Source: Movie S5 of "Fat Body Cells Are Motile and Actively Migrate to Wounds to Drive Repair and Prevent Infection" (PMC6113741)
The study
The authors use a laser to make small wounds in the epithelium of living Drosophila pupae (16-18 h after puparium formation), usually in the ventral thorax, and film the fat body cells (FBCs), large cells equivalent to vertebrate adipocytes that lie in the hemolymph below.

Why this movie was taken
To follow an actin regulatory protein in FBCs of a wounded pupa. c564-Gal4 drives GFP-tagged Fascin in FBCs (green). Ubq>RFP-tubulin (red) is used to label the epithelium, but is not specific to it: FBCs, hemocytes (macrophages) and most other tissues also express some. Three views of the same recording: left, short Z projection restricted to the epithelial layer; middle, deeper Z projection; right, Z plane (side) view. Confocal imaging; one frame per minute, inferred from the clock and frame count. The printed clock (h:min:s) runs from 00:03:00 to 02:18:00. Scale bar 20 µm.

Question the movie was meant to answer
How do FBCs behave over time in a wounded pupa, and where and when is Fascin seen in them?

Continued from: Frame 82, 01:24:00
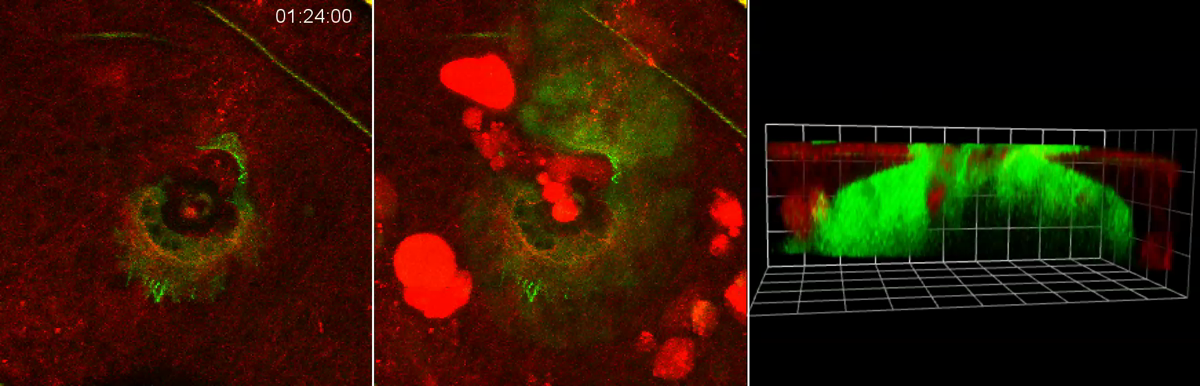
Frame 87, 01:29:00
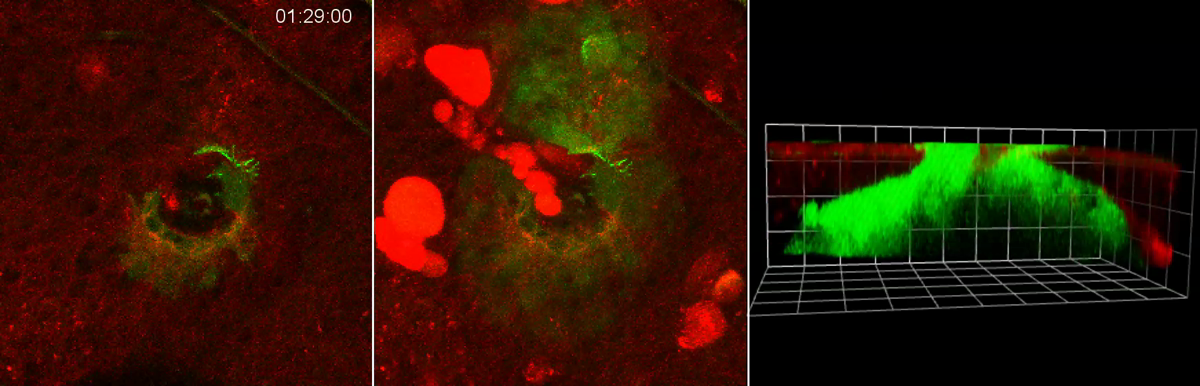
The first fat body cell is now wrapping around the hole from both sides, while actin bundling shifts from its outer rim to the place where the two cells meet. Its outward Fascin spikes largely disappear by 89 min, with only weak returns on the way. Diffuse Fascin meanwhile advances along both flanks: a rounded, vacuolated lobe appears beside the probable hemocyte chain by 88 min, after brief rods there, and a smooth patch fills in on the opposite flank.

Above that patch, the second cell's hook sprouts short, outward-pointing rods that become a branching brush. These may belong to the first cell's advancing end, so my assigning the whole hook to the second cell is now uncertain.

In side view, one body tapers into a thicker neck beneath the wound as its outer flank flattens, suggesting cytoplasm is moving toward the hole. The tubulin column between the cells almost vanishes. Hemocyte-like bodies line up tightly under the gap, perhaps squeezed, and a large double one drifts outward. The centre remains open.

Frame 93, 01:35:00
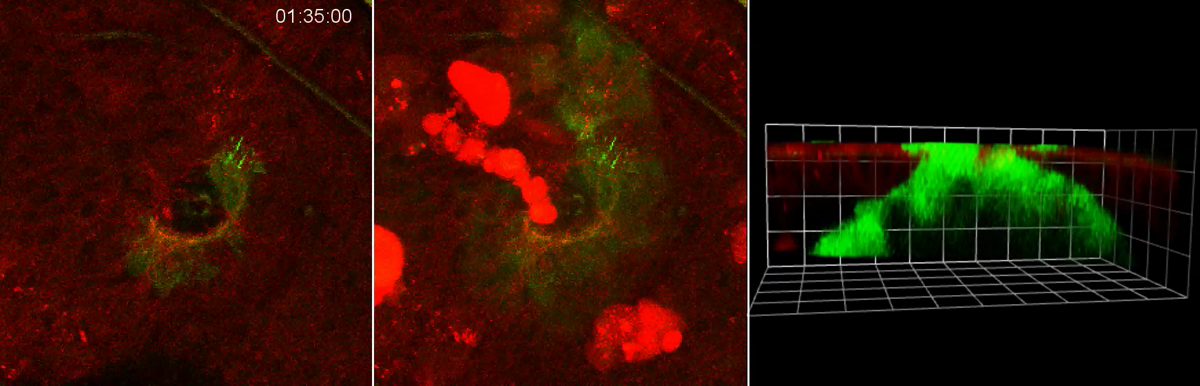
The second fat body cell is giving up its hold, and the first is losing contact area even as one end advances. The second cell's Fascin hook dwindles to a fragment by 1:32 and is gone by 1:33. Its vacuolated body narrows and dims, and in side view the flank on that side shrinks to a thin slope and a small residual lump by 1:35. It is probably withdrawing or sliding out of the imaged volume.

The outward-pointing Fascin spikes outlast the hook. They fan out, thicken into separate rods at 1:34 and cap the smooth patch of the first cell, so they more likely mark that cell's protruding front. Elsewhere its Fascin-positive contact recedes, losing about a quarter of its area since 1:29. Brief rods on the opposite flank at 1:31-1:32 bring no lasting advance and the vacuolated lobe fades, so the two-sided wrapping was premature.

Meanwhile the microtubule-rich ring around the opening tightens from about 16 to 12 µm from the centre, so the epithelium is probably closing around the narrowing FBC contact. Probable hemocytes rejoin into one continuous chain ending beneath the hole, as the large one beside them stops moving in after about 1:32. The centre remains open.

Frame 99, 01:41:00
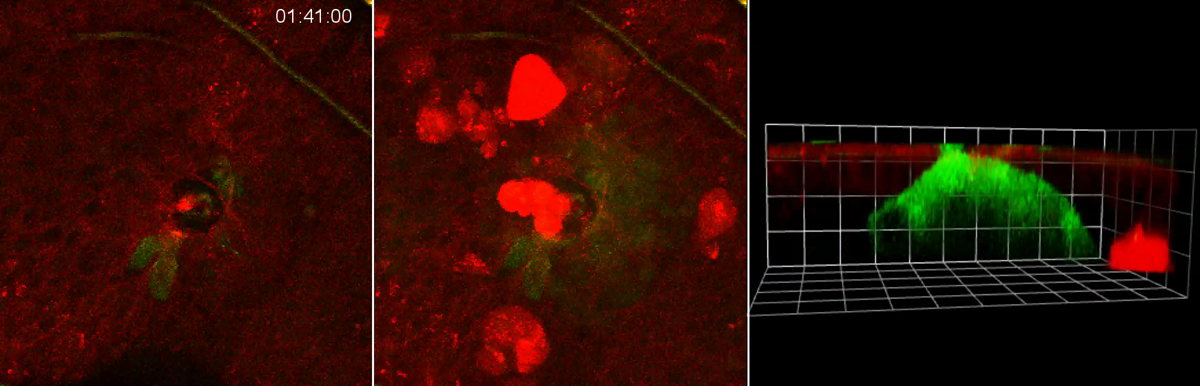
The remaining fat body cell is now losing much of its grip on the epithelium. Its outward Fascin rods vanish within a minute, so the advancing front I described was short-lived. The lamella then retracts unevenly: one flank shrinks to a small patch, while the other recedes into two finger-like lobes by 1:41. Tubulin bunches into a bright focus with radiating strands at 1:38-1:40, then largely fades. In side view the broad contact at epithelial level narrows to a point, though the dome stays tall. Actin unbundling with peeling of the lamella is probable; since the epithelium stays in focus, focal drift is unlikely to explain it.

The second cell's residual lump is gone by 1:40, supporting withdrawal or exit from the imaged volume.

Meanwhile the gap becomes rounder and roughly a quarter narrower, so the epithelium closes as the FBC contacts recede. The hemocyte-like chain breaks at 1:40, its inner part compacting beneath the hole, and a tubulin-rich body appears inside the gap. The wound remains open.

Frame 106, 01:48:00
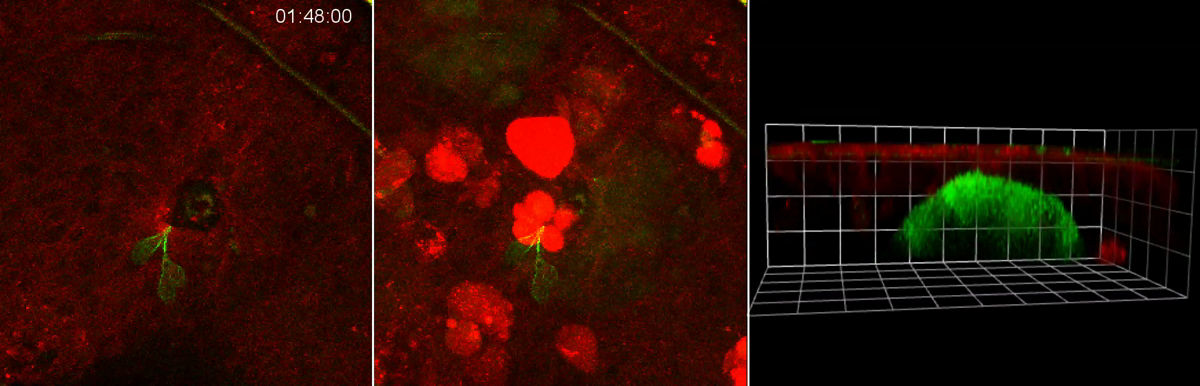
The remaining fat body cell is letting go of the epithelium and rounding up. In side view, its narrow apex holds at epithelial level until 1:43, slips below by 1:45, and leaves a smooth dome under a dark space by 1:47-1:48. The small contact on one flank also fades, while the epithelium stays in focus, so release is likelier than focal drift.

The two finger-like lobes on the other flank remain. From 1:46 their diffuse, meshy Fascin sharpens into vein-like bundles and bright outlines, and by 1:48 the lobes hang from a thin, branched, Fascin-rich stalk converging on the wound margin. In side view, Fascin also stays at the outer face of the epithelium as the body drops away beneath. The lobes are therefore probably parts of the flange left outside the sheet, and the stalk the strand by which they still pass toward the closing hole, perhaps under tension. The stalk's link to the FBC body is not resolved.

The gap barely narrows. Probable hemocytes compact into a rosette at its edge, and the large one moves closer. A dim, vacuolated Fascin-positive patch appears farther away by 1:48, packed with bright granules like another FBC.

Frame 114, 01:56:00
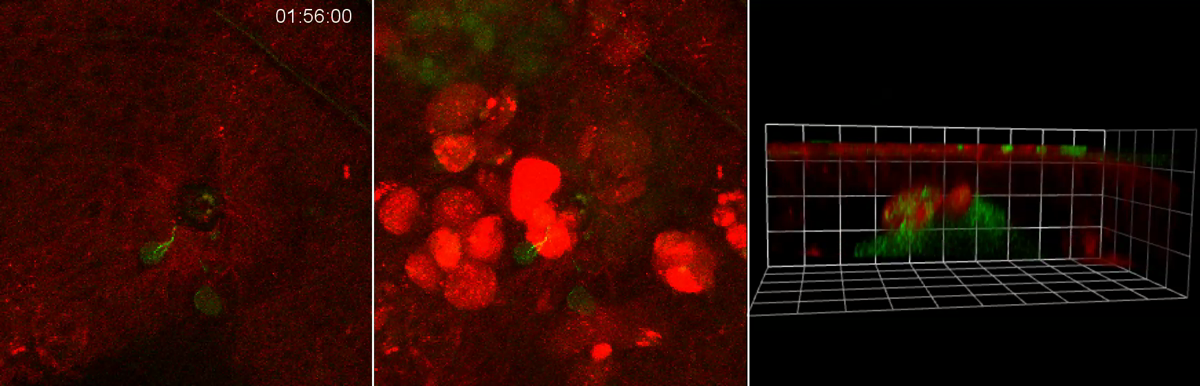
The remaining fat body cell is withdrawing from the wound and leaving pieces of itself behind. Its dome has been shrinking since 1:48, then loses most of its remaining height and width between 1:52 and 1:56, while the epithelium stays in focus. Its body also starts to shift sideways across the wound, about 12 µm by 1:56. Active departure or displacement by flow could explain this.

The Fascin-rich strand to the outer lobe stretches thin at 1:51-1:52, bends, and breaks between 1:53 and 1:56, leaving a short fragment; the freed lobe rounds up and moves away from the wound. The nearer lobe also rounds but stays tethered at the margin. In side view, Fascin patches lie at the outer face of the epithelium, so the lobes are probably flange cytoplasm pinched off and stranded there.

Probable hemocytes climb over the sinking cell's flank and gather beside the wound. The large one touches the rosette, separates, then presses against it by 1:56. They lie below the sheet, so they may not reach the stranded pieces. Some speckled cells also carry GFP, perhaps engulfed FBC material or their own c564 expression.

Epithelial microtubules point radially toward the hole, but the gap barely narrows.

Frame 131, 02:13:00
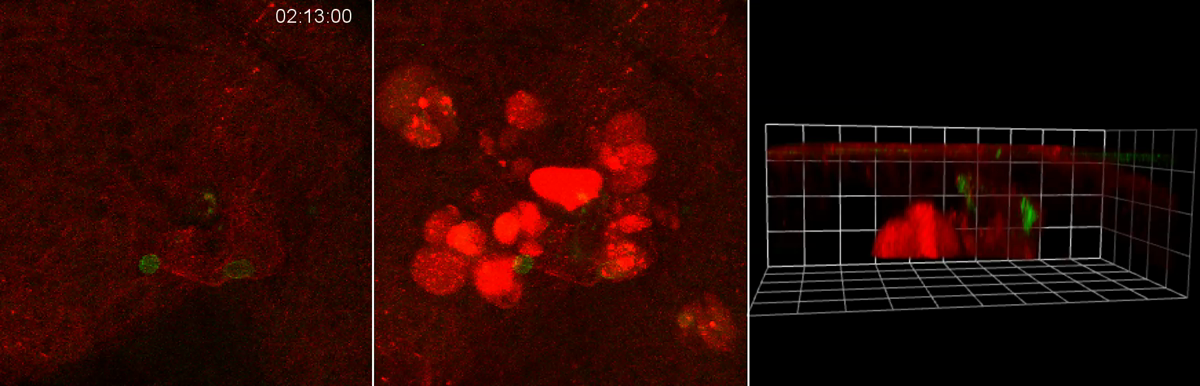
The last fat body cell has left the imaged volume, but pieces of it remain at the wound. Its dim, vacuolated body crosses beside the hole to the opposite flank, moving about 28 µm between 1:56 and 2:04, then sinks toward the floor of the volume and is gone by 2:13. That pace, near 3.5 µm per minute, matches the average speed of FBCs swimming in pupae of this age [PMC12148041], so active departure is plausible, although flow is not excluded.

The tethered lobe's Fascin stalk breaks into short fragments and specks from about 1:59, some of which linger between lobe and wound until about 2:10. The lobe stays near the epithelium as a smooth sphere, supporting detached cytoplasm. The outer lobe instead drifts around and slightly closer to the wound, elongating along a newly visible tubulin arc; a spread cell may be dragging it.

The large probable hemocyte separates from the rosette by 2:05, then turns and stretches beneath the hole by 2:13. The dark disc at the wound's centre stays about 17 µm wide until about 2:06 and is fainter and less sharply bounded by 2:13, so closure probably continues without the FBC. The arc of signal inside it was there before any FBC arrived and is probably scarred cuticle.

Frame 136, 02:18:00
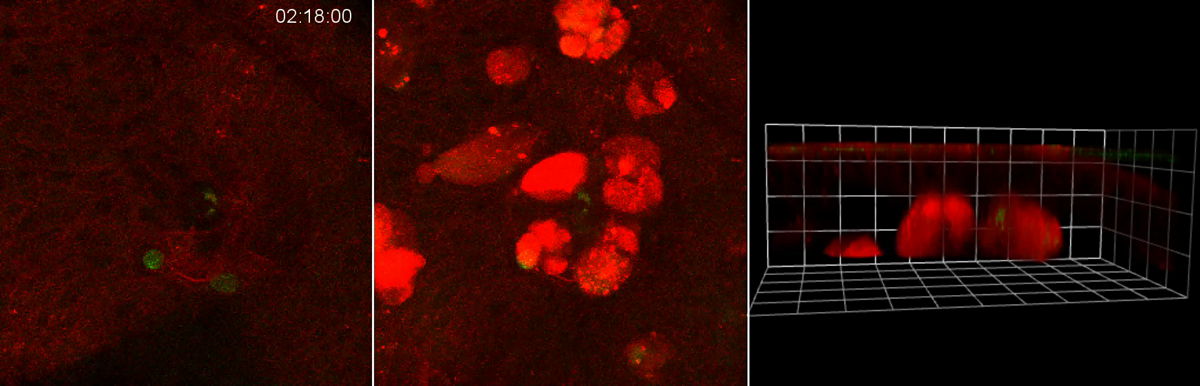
No fat body cell visibly returns to plug the wound; its Fascin-positive remnants stay while probable hemocytes sort themselves around them. The outer lobe, stretched along the tubulin arc at 2:13, rounds up by 2:17 and shifts only slightly, so any pull on it has eased; a large speckled cell overlaps it in the deeper projection. The other sphere stays intact at epithelial level. A compact lobed cell presses close and overlaps it by 2:18. Both overlaps could be early engulfment, or simply cells lying on the other side of the sheet.

The rosette splits: its large speckled members drift out together, suggesting loose attachment or flow, while the lobed cell holds its place. A large, smooth cell with faint GFP enters at 2:15, turns and tapers toward the wound by 2:18, trailing a small knob. That shape suggests active migration, but whether it is a hemocyte or another FBC is unclear.

The centre of the wound is now only a dim patch in the epithelial tubulin, still marked by the fixed arc of probable cuticle scar. Its edge is too faint to measure, so the hole may be nearly closed, but complete closure is not shown.

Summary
The wounded epithelium and two fat body cells (FBCs) respond together, as probable hemocytes gather and rearrange beneath the hole. At 3-6 min the hole is nearly 60 µm wide. Between 9 and 21 min a thin, filament-bearing layer spreads in from its margin, leaving an opening about 20 µm wide. FBCs rise from 7 min, climbing and sinking independently, which favours self-propulsion over uniform flow. Fascin-rich rods, probably actin bundles, reach one margin at 20-21 min, form an arc by 30 and a lamella by 43. By then the first FBC fills the full thickness of the epithelial layer on its side, and by 60 its rim flares into a flange over the outer face of the sheet. A second FBC gains a foothold opposite from 40 min. The two meet along one side of the hole by 84. The second is gone by 1:40. The first shrinks back from 1:29, detaches at 1:43-1:45, crosses to the opposite flank and leaves by 2:13, leaving Fascin-positive lobes. The microtubule-rich ring around the hole tightens meanwhile. Only a dim central patch remains at 2:18, so closure is likely far advanced but not shown complete.

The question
Largely answered. FBCs rise to the wound, attach at its margin, spread through and over the breach, then detach and leave. Fascin is diffuse in approaching cells (9-17 min), where bright granules, partly autofluorescent, add to the signal; transient specks and rods appear from 13 min. During attachment it concentrates in rods and spikes at the margin (21-43 min), then at the outer rim and ends of the flange (43-84 min, 1:31-1:34) and along its wound-facing edge (from about 1:22). It sharpens in stalks at 1:46-1:56 and persists in lobes (2:18). The contact covers about 1,100 µm² at 49-77 min, roughly half of the 10-min opening. The movie does not establish how FBCs swim, whether Fascin is required, or whether the seal is tight: the centre is never visibly covered by Fascin at epithelial level. The fixed arc of signal there is probably scarred cuticle.

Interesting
1. The first FBC clamps the wound edge like a rivet: in side view (1:00-1:34) epithelium lies between its outer flange and its body, and Fascin spikes at the flange rim point outward and regrow in bursts. Axial blur is a limit, but the layering repeats over many minutes. An epithelial membrane marker, electron microscopy and FBC-specific Fascin knockdown would test it.

2. The departing FBC leaves rounded lobes after Fascin-rich stalks thin and break (1:48-2:02). Residual Fascin lies at the outer face of the epithelium, so flange pieces were probably trapped outside as the hole tightened. I am moderately sure of detachment, unsure of their fate. FBC membrane and hemocyte-specific markers, with photoactivation to test continuity, would help.

3. Tubulin forms a band along the wound-facing side of the Fascin crescent by 60 min, moves inward until about 1:41 and bunches as the contact recedes. It could be FBC microtubules stabilising the lamella or the closing epithelial edge, because RFP-tubulin is widespread. Cell-type-specific tubulin labelling would settle this.

